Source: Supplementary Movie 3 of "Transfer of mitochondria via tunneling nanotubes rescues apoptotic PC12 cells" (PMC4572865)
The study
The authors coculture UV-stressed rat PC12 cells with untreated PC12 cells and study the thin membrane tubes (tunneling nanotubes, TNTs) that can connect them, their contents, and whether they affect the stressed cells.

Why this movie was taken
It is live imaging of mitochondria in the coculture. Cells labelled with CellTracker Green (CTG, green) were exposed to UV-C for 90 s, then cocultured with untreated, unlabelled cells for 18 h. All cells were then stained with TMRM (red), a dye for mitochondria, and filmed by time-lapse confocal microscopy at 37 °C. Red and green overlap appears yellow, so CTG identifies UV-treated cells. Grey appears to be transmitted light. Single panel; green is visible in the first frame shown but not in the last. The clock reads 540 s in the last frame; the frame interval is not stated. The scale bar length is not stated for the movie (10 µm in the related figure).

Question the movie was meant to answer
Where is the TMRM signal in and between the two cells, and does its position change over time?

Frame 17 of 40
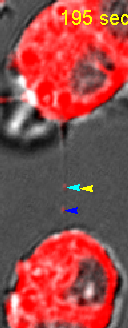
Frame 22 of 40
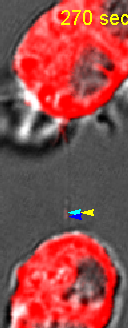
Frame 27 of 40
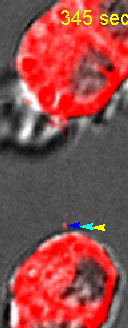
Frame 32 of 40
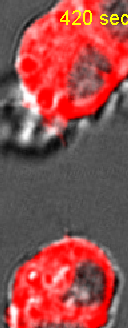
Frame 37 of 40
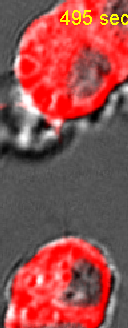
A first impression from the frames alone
Cargo switches from independent movement to a convoy with nearly fixed spacing close to the stressed cell. Frames show: up to about 270 s the spots differ in speed, catch up, separate and slip back. From about 285 s the front cluster and the trailing bead approach the stressed cell with nearly constant spacing, although a clear space separates them. Known: cargoes on separate motors normally keep separate speeds, pauses and reversals. Inference: transport mode may change near the recipient end, from individual motors to a shared carrier, a moving track, or tube membrane drawn in by the stressed cell. The last would mean the recipient helps pull cargo in, which the background does not address.

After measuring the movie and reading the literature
Trailing mitochondrial spot follows; lockstep not shown
In one tube, a faint second spot follows the bright mitochondrial spot into the stressed cell about 1 micrometre behind, but their step-by-step movements do not match, so the movie does not show, and is too coarse to exclude, that they are pulled in as one unit.

What cannot be tested comes first. There is one tube and one pair of cargoes, followed for seven 15 s steps, with no membrane or cytoskeleton label. No mechanism, whether shared carrier, moving track or membrane drawn in by the stressed cell, can be decided here. Neither of the two other movies shows mitochondria in a tube.

What is seen: a bead trails the front cluster in 8 of 8 frames 22-29. It is clearly TMRM-positive in only 3 of those 8, so calling it a mitochondrion is an inference. The gap closes from about 23 px to 11 px by frame 21, then stays between about 8 and 14 px, roughly 1-1.6 µm. The slowing of that closure is suggestive: p = 0.008-0.015 with the break chosen by eye, 0.05-0.11 when the break may fall anywhere. It is the steadiest 7-frame gap measured.

The claimed switch to a convoy is not supported. Front and bead steps are uncorrelated after frame 22 (0.14, or -0.06 to -0.01 by centroids) and no more correlated than before. The gap varies by about 4 px. Independent movers with equal mean speed would look this steady about half the time, although equal mean speed is assumed in that test. The evidence is not decisive: a rigid pair would show this gap range in 0.1% of trials at 0.5 px localisation error, 4% at 0.7 px, but 24% at 0.9 px, and the correlation test is weaker still. A convoy is disfavoured, not excluded. The recipient rim is static during the main advance, which removes cell retreat but not membrane flow.

The work also raises a question about the annotation. At frame 22 the yellow and cyan labels jump to the front cluster, while the bead appears 1-3 px from where the rear pair had been; the label jump is 6.5-10.6 px. The tube image shifts sideways and red dims at the same time, probably a focus change. Supplementary Figure 4a puts its highest speed, about 77 nm/s, at this moment. At least one cargo may not have merged. Against this, a front doublet at frame 22 and brightening in frames 25-26 fit a partial merger.

The source paper already reports independent, uneven motion and meeting before entry, and SH-SY5Y tubes show several mitochondria moving one way unevenly. What is left as new is the unreported trailing bead and its slowing approach, in one tube. Faster imaging with a marked membrane would settle the rest.

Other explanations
1. Shared carrier or moving track (true convoy), about 0.17. For: gap closing slows; mean speeds similar (2.1-2.6 and 2.8-2.9 px/frame); steadiest 7-frame gap measured. Against: no step correlation, gap range about 4 px. Excluded only if localisation error is about 0.5 px or less.

2. Tube membrane drawn in, or broken tube retracting, about 0.09. For: tube line in transmitted light is lost in the average of frames 31-40. Against: recipient rim stays at 234-235 px in frames 21-27 while the cargo advances about 12 px, which excludes rim retreat but not membrane flow; patchy tube line above the bead after frame 22. Untestable here without a membrane mark.

3. Queueing in a narrow tube, about 0.13. For: rear cargo never overtakes, gap shrinks then holds; the front speeds up as the rear approaches (1.2 to 2.1-2.6 px/frame). Against: earlier spots came within 4-9 px of each other, so 10 px is not an evident contact distance.

4. Bead is an empty swelling or an optical effect, about 0.06. For: near grey in 5 of 8 frames. Against: advances in 7 of 7 steps and is TMRM-positive in 3 of 8 frames.

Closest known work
Nearest: PMC4572865 (source, opened): same movie, independent uneven motion, bunching before entry. Left as new: a trailing bead about 1.2 µm behind the cluster, and slower gap closing after frame 21.
PMC6341166 (opened, passages): several mitochondrial puncta move one way in SH-SY5Y nanotubes at 0.05 µm/s, unevenly; no spacing analysis in passages read.
PMC11011538 (opened, passages): saltatory mitochondria in B-lymphoma nanotubes, about 28 nm/s, kinesin and myosin VI; no spacing analysis in passages read.
PMC6334941 (opened, passages): theory of large particles in membrane tubes; multi-particle organisation left open.
PMC10598779 (opened, passages): mitochondria in glioma nanotubes, 5-10 min intervals.
PMC5544698, PMC3823856 (abstracts only): docked mitochondria as marks of bulk cytoskeletal advance in axons.

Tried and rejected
Repeated frames: only 1-3. Rim retreat as the cause of motion: rim static in frames 21-27. Colour artefact: bead is in raw red and in grey and moves. Tube breakage: single-frame filter too noisy. Merger by integrated intensity: inconclusive, rim glow and focus change. Lagged correlation: opposite signs, n = 6. Positive control: tracking recovers the yellow-on-cyan catch-up, gap 39 to 5 px in frames 4-10. My first power estimate assumed larger true steps and was too favourable; a check replaces it. Seven searches returned no title or opening about a convoy; the index is limited.

